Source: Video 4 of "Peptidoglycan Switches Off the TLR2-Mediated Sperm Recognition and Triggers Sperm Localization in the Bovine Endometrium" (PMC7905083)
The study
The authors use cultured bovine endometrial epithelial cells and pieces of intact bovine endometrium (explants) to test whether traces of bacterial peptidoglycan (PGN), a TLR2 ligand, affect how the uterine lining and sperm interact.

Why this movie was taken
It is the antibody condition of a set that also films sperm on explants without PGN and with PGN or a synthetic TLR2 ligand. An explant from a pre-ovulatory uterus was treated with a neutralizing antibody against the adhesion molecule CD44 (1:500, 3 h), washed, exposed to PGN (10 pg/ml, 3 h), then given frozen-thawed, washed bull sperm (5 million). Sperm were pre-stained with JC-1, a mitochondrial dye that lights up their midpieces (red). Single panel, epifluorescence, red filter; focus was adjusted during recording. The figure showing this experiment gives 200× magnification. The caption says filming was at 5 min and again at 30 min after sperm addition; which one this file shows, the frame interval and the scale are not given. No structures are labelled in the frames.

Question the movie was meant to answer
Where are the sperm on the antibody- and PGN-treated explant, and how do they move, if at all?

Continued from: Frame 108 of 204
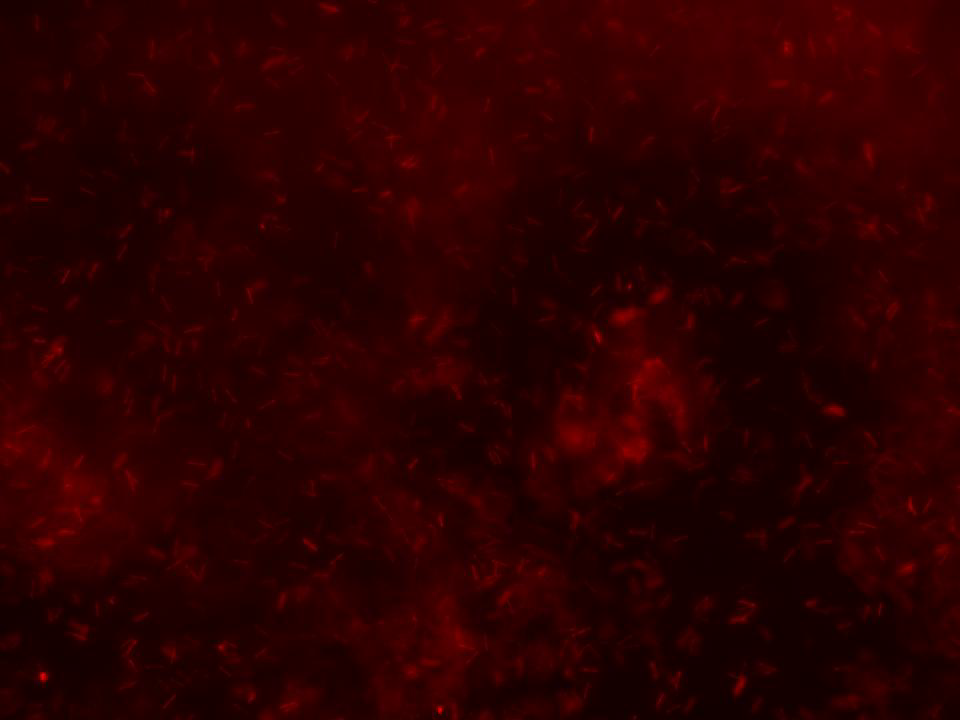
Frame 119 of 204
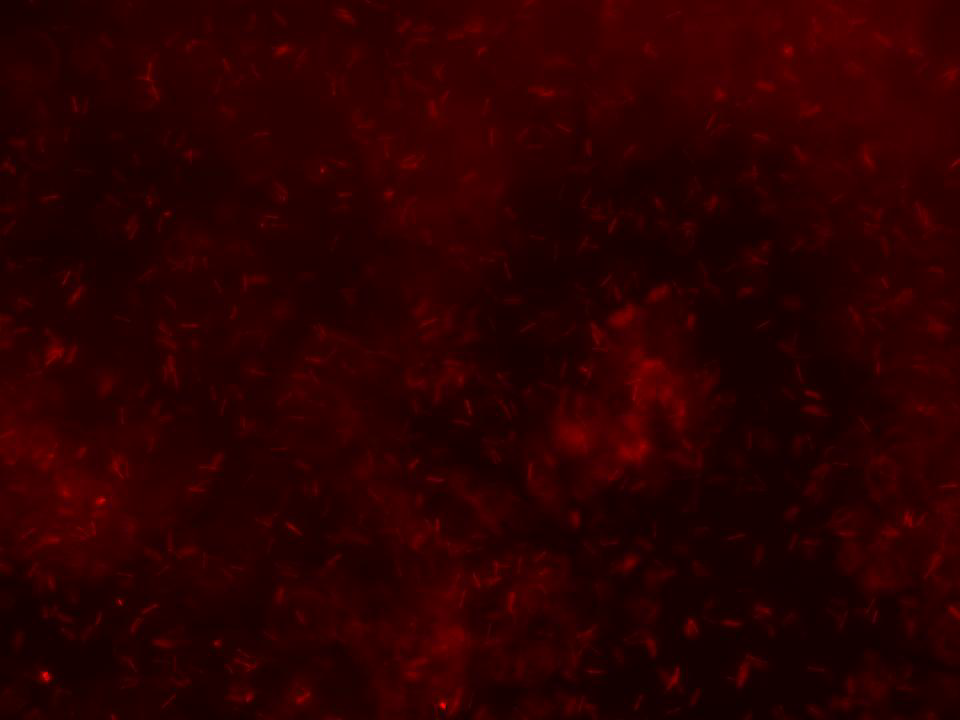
Slow sperm keep advancing in company, and apparent anchor sites prove movable. The thick signal creeping toward the hazy patch continues by somewhat more than a midpiece length and resolves into two near-parallel strands that travel together. Since two midpieces met there earlier, these are probably two sperm moving side by side, each beating against drag.

In the lower dark area, a V-shaped signal opens, flattens and separates into two midpieces with a gap between them. They were probably two neighbouring sperm, at least one of them slow or weakly held. Another midpiece nearby edges upward.

The V-shaped pair near the right margin also moves, edging downward by nearly a midpiece length as its two arms tilt, while a further midpiece creeps toward it from the side of the rounded area. Neither arm is therefore fixed.

The hazy patch gains no visible sperm, so these local encounters again produce no detectable recruitment.

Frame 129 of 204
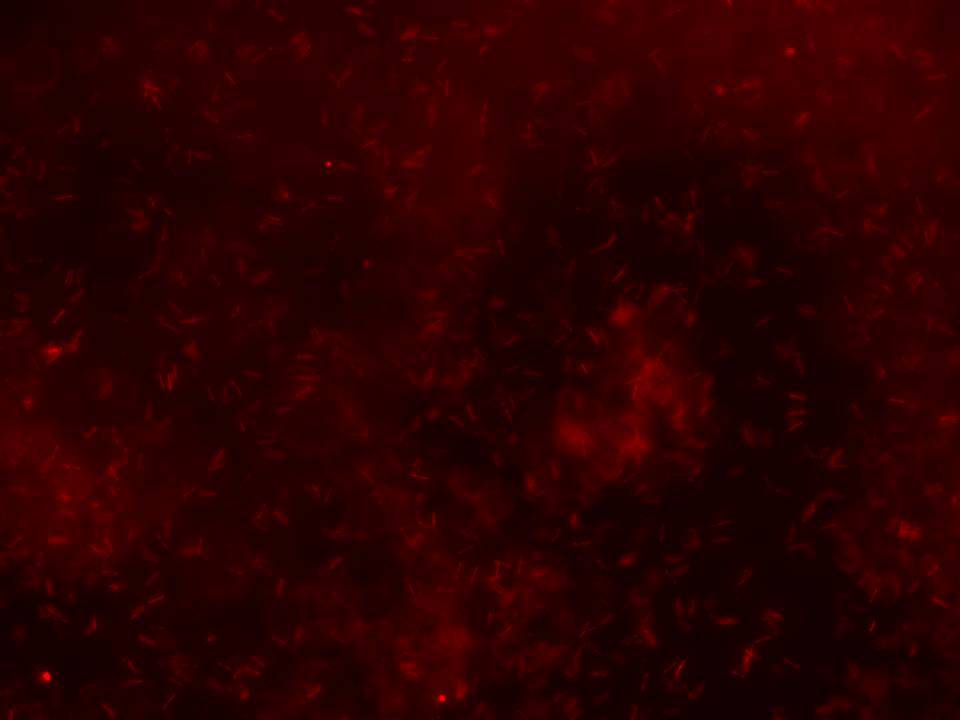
Slow sperm meet and line up while continuing to move. To the right of the hazy patch, two neighbouring midpieces tilt and shift toward the patch by a little less than a length, and on the way the signal becomes a stack of three or so near-parallel strands that lasts to the end of the interval. Several sperm side by side, or the same two beating and caught at more than one position, could produce it; its steady displacement argues against a sticky site.

Along the edge of the rounded area, a loose diagonal line of midpieces sharpens early and partly persists while its members shift. They may be following a fold edge, though unlabelled epithelium cannot confirm that.

Within the rounded area, a slow midpiece reaches the pair that had been edging downward from above. Their signals merge into a bright fan, so this is an encounter between sperm rather than one tethered cell opening out. One nearly horizontal midpiece in the lower dark area slips by about half its length without turning, so it is probably weakly motile. The hazy patch still does not grow.

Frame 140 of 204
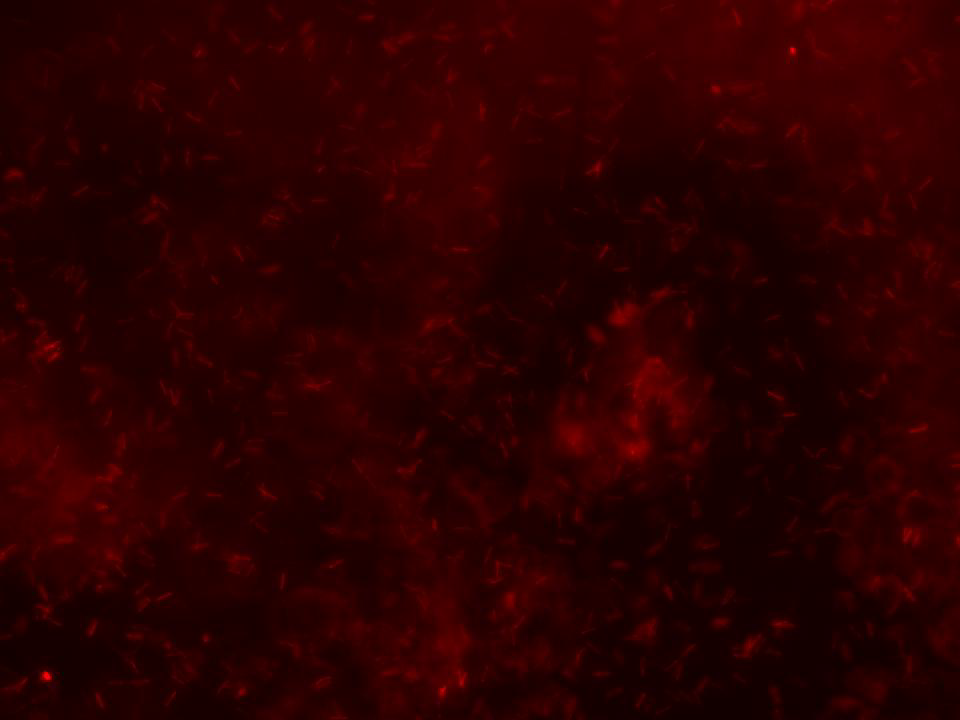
Slow sperm movement is visible across the dark area and its borders. The stack of near-parallel midpieces beside the hazy patch continues toward it by about one midpiece length, thinning from three or so strands to two as these tilt and slip out of side-by-side alignment. This was probably two slow sperm beating or rolling against drag, with midpieces caught at more than one position.

Near the right margin, another midpiece creeps steadily toward the patch by nearly two lengths, roughly along its axis while changing tilt. Other cells move in other directions, which argues against tissue drift or a current. The fanned signal in the rounded area hardly shifts and resolves into two parallel midpieces, which fits two sperm lying together and still beating. In the lower dark area, two nearly horizontal midpieces slip apart by about half a length each, one rocking as it goes, so both are probably weak swimmers rather than anchored or dead.

The hazy patch shows no net recruitment.

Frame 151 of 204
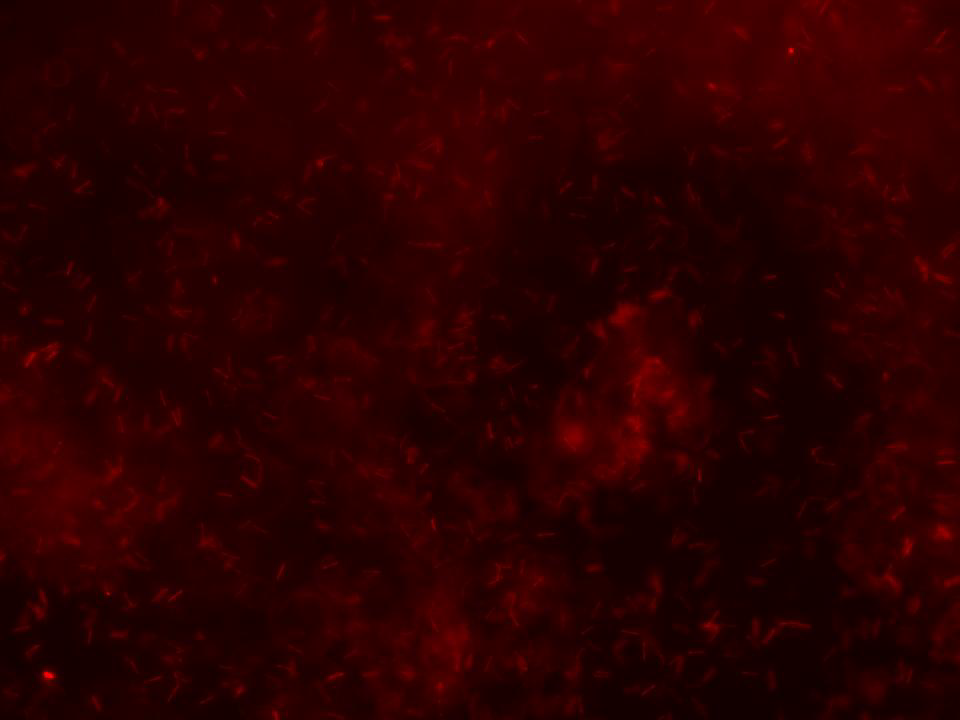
Slow sperm now show themselves as separate cells. Beside the hazy patch, the two midpieces left from the stack move toward the patch at different rates: the lower by about its own length or slightly more, the upper by less, so that they end almost one above the other. This favours two neighbouring sperm, each thrusting against drag, over a single beating sperm.

Near the right margin, the leftward creeper covers about another midpiece length, then becomes hard to follow. In the lower dark area, a V-shaped signal shifts slightly and meets the end of a nearly horizontal streak that itself edges away by about half a length; this may be a shared obstacle or overlap in depth, not binding. Next to them, another midpiece slips slightly while a second sperm comes down across it, so the crossed shape there comes from passing neighbours rather than one tethered beat.

The pair in the rounded area narrows to one streak and edges downward by more than half a length, so it too is slowed but not fixed. The hazy patch again shows no net recruitment.

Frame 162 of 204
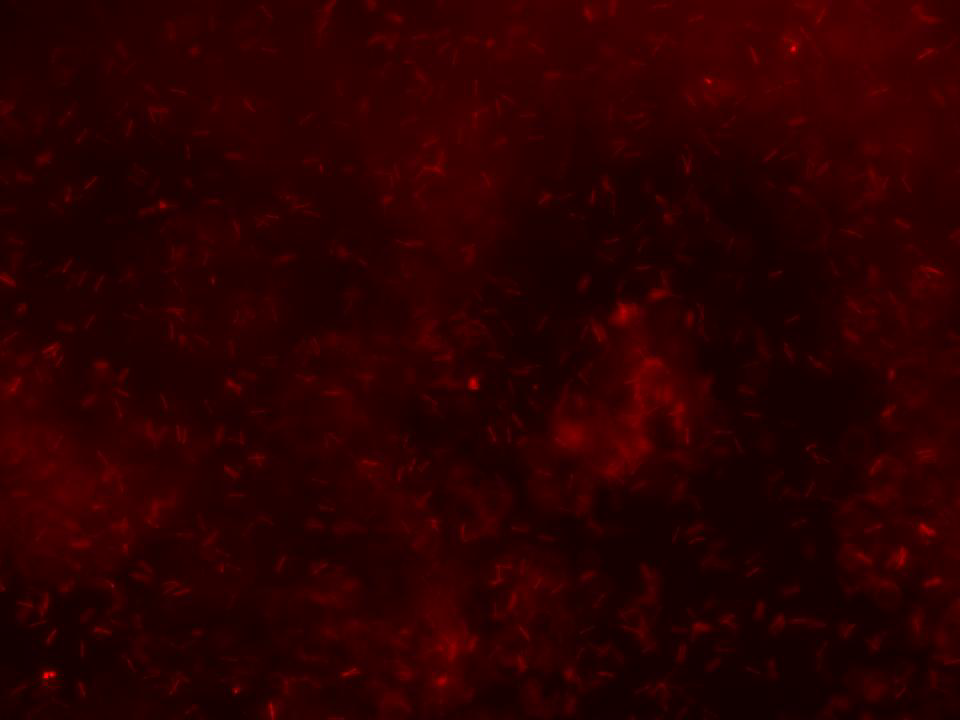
Slow sperm keep thrusting against drag, and their departure leaves a bare stretch of mucosa. The two midpieces beside the hazy patch continue toward it by less than about their own length, and another, higher up, first holds its place and then shifts obliquely toward the upper left. The part of the dark area they have left, about four by three midpiece lengths, holds no midpieces by the end of the interval, although sperm had occupied it until then. Slow cells would refill such a gap only gradually, so it does not show that sperm avoid the site.

In the lower dark area, the V-shaped signal resolves into two sperm, one of which moves upward and away. The nearly horizontal streak it had met lengthens and begins to part into two midpieces end to end, so obstacle or overlap remains likelier than binding. The hooked signal near the rounded area opens and crosses almost at one site, fitting weakly tethered beating or two overlapping sperm.

Left of the patch, a compact signal brightens mid-interval and stays. It may be a held sperm tipped upright, its midpiece seen end-on, though a dead cell or particle is possible. Net recruitment is not visible.

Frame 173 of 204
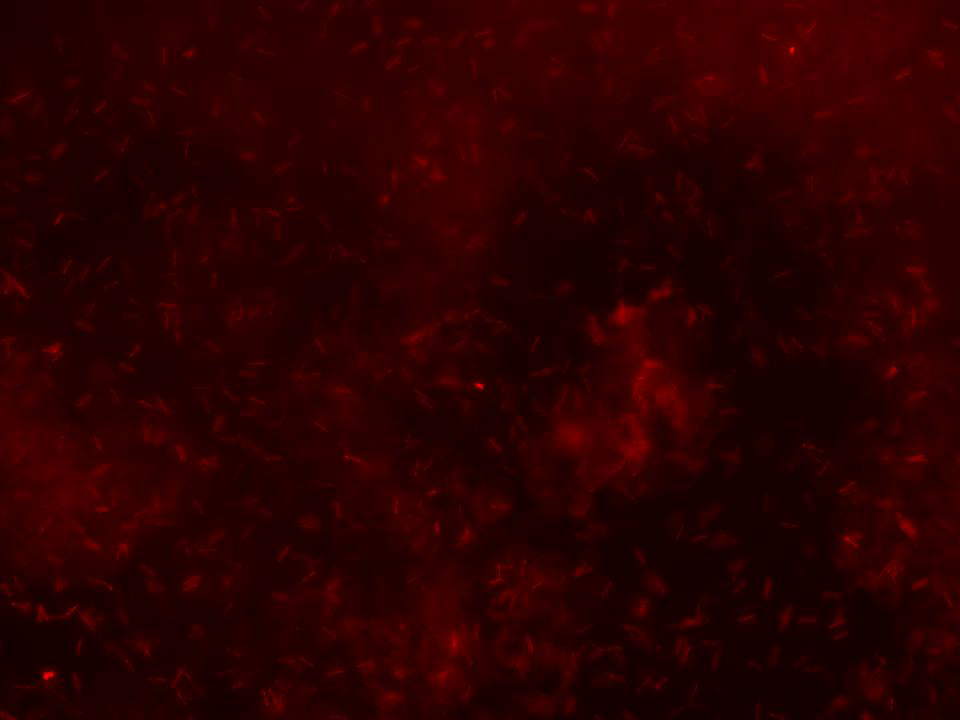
Slow and held sperm continue to work against the mucosa without a net shift. The hooked signal near the rounded area opens, closes almost to a line and reopens near one site. A beating, weakly tethered sperm could do this, but a second sperm creeps up beside it during the interval, so two overlapping cells are just as likely.

Within the rounded area, a bright midpiece creeps steadily leftward by about its own length, keeping nearly the same tilt. The hooked signal does not shift with it, so tissue drift cannot explain this; weak thrust against surface drag probably can. On the area's near rim, two slow midpieces converge and make a forked signal late in the interval, an encounter between neighbours rather than a new attachment.

The bare stretch beside the hazy patch stays empty: no sperm crosses it, as expected if the cells move slowly and none happens to head that way. The two sperm near it still edge toward the patch, the upper now ahead, supporting independent movement. The compact signal left of the patch lengthens as it nudges rightward, which favours a tilting sperm over inert debris. The patch keeps its outline.

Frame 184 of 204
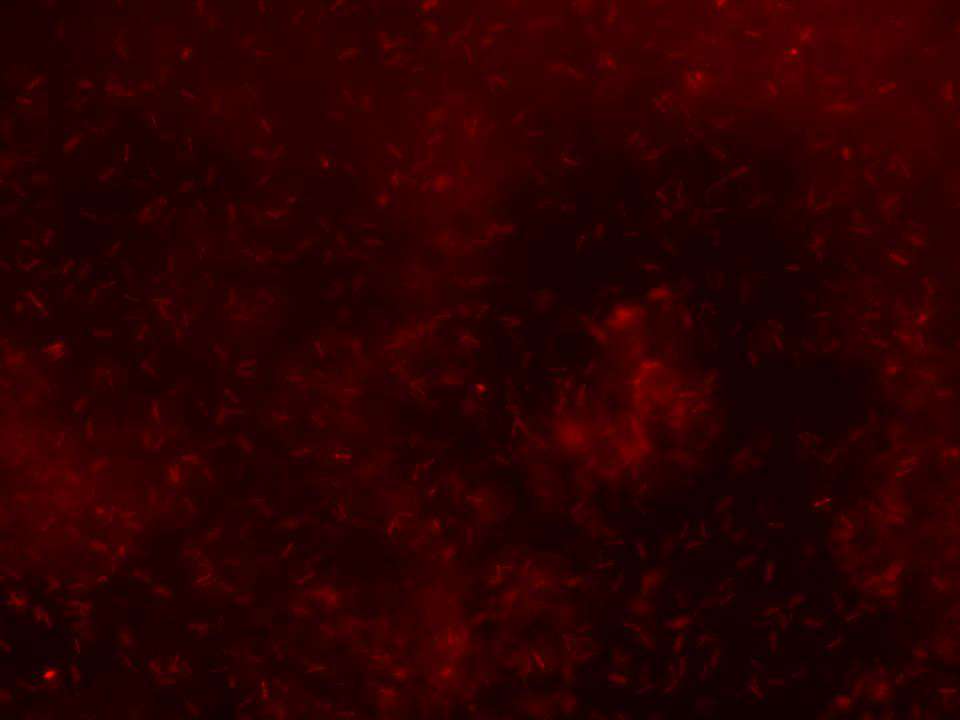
Slow, surface-limited movement is again clearest around the rounded area, with no net shift in the population. A creeping sperm at its edge moves leftward and slightly down by nearly two midpiece lengths, ending bright in the neighbouring dark area, probably thrusting against drag. The hooked signal nearby stays almost in place as its strands open and cross, so tissue drift cannot carry the creeper.

The forked signal on the rounded area's near rim keeps its site through most of the interval, then narrows and begins to part. Since two slow midpieces made it, this fits neighbours that met and are separating better than one held, beating sperm; the rim also blurs, so release from the tissue is not shown.

In the lower dark area, a nearly horizontal sperm slips leftward by less than its own length, so it is probably a weak swimmer. The bare stretch beside the hazy patch remains empty. The compact signal left of the patch barely moves, leaving a held sperm or debris possible. The hazy patch still shows no recruitment.

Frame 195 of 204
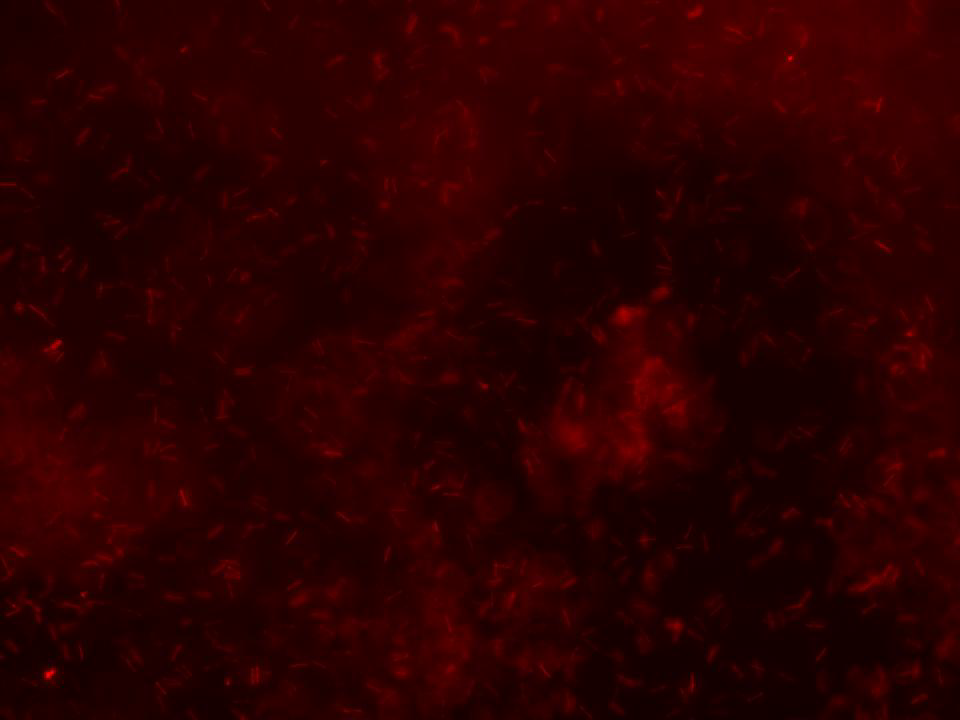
Sperm remain a mixture of creeping and nearly stationary cells, with no net shift. The creeper that left the edge of the rounded area pushes on leftward through the dark area by more than a midpiece length, dimming as it goes, perhaps by tilting or changing depth. The hooked signal near it narrows but holds its site, so drift still cannot explain the creeping.

Near the right margin, several midpieces shift into a small arch or ring. Sperm caught along the rim of a pit or fold could do this, but so could beating neighbours, and gland entry is not shown. At the rounded area's upper rim, a row of near-parallel midpieces forms and dims but is still present at the end of the interval, so a few slow sperm are being held up or slowed together there. Bright midpieces on its lower part stay together.

The bare stretch beside the hazy patch stays without sperm. The compact signal left of the patch repeatedly dims and brightens almost in place, so a held, tilting sperm remains more likely than debris. The patch gains no visible sperm.

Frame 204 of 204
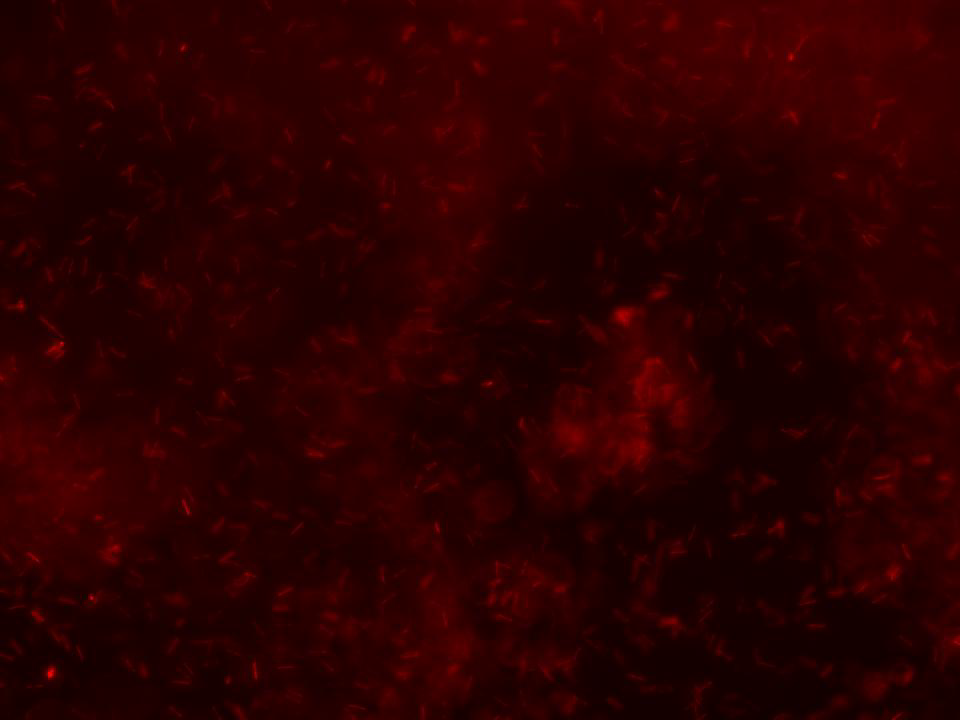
The sperm population ends the recording as it began: most cells creep in mixed directions and a minority hardly move. Beside the hazy patch, a midpiece signal stays almost in place while changing from a streak to a shallow V, and one in the lower dark area tilts about its site. Both fit beating against a tether or strong drag. Between them, two midpieces close into a compact fork, by slow convergence or overlap in depth.

Other groupings fail to last. The small arch near the right margin breaks up, weakening my suggestion of sperm caught along a pit rim, and the bright cluster in the rounded area loosens into separate midpieces. The bare stretch beside the patch is still not refilled.

The hazy patch keeps its outline, so this recording shows neither net recruitment nor gland entry. Sperm stay motile and spread out after anti-CD44 and PGN. The PGN recording without antibody looks different, with dense tufts of sperm that keep their sites as they beat. The contrast fits CD44 helping PGN to gather sperm, but one recording of each, with unknown timing, cannot prove it.

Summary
Bull sperm move over the folded endometrial surface, where mucus, surface relief and adhesion can slow or hold them. In other work most swim smoothly over the luminal epithelium, a few enter glands, and this triggers a weak TLR2-dependent inflammation (PMC10766357). Here JC-1 shows only midpieces, so attachment has to be inferred from motion. Times are frame numbers because the interval is unknown.

About 500 midpieces lie across the explant at any moment, spaced no more clumped than chance and without shared orientation. From frame 1 to 204 nearly all can be seen to move slowly. Over ten or so frames, about half of those followed shift less than half a midpiece length, about a third less than a quarter, and roughly one in six more than a whole length; no separate fast class appears. Headings are random and the tissue does not drift, so the sperm probably propel themselves.

Few cells are truly fixed. A midpiece near the right margin that looks anchored in any short interval travels several midpiece lengths by frame 119, and many V-shaped, forked or stacked signals are two slow sperm meeting or parting (frames 53–64, 105, 121–124, 166–187). From about frame 157 a stretch beside the hazy patch, about four by three midpiece lengths, empties and is not refilled. The hazy patch keeps its outline, and the population shows no net shift.

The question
The movie answers this largely. Sperm are spread across the whole visible mucosa without growing accumulation anywhere, and they creep slowly in all directions while a minority rock or stay nearly still. Gland entry is never shown: glands are unlabelled, and the hazy patch could be a gland, a fold or fluorescent tissue.

The companion movies differ. With PGN alone, or with the synthetic TLR2 ligand, sperm stand in dense tufts and beat in place. Over 25 frames about 43% of midpiece positions persist with PGN alone, against 12% here (about 4–5% by chance). This fits CD44 helping PGN to gather and hold sperm, in line with cultured cells, where hyaluronan, a CD44 ligand, raises sperm attachment (PMC10206253). It is not proof: each condition is one recording, frame intervals and time points (5 or 30 min) are unknown, crowding raises apparent persistence, and no isotype-antibody control is available.

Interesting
First, midpiece-sized streaks on the hazy patch's upper rim keep the same places from frame 1 to 204, and the patch's texture also persists. Long-lodged sperm are possible, but so is tissue fluorescence (low confidence). Filming before sperm addition, then labelling nuclei and sectioning the site, would separate them.

Second, almost the whole population is slow, not just a subset (high confidence in slow relative to the frame rate, low in its cause). Weak swimming after freezing and drag from mucus or epithelium are my guesses. Tracking at a known frame rate, on tissue with and without mucus and on glass, would test this.

Third, apparent holds usually yield, suggesting weak, reversible contact or drag rather than firm binding (moderate confidence; overlap and focus can mimic release). Labelled heads, confocal tracking and dwell times with isotype antibody versus anti-CD44 would show whether CD44 lengthens contact.

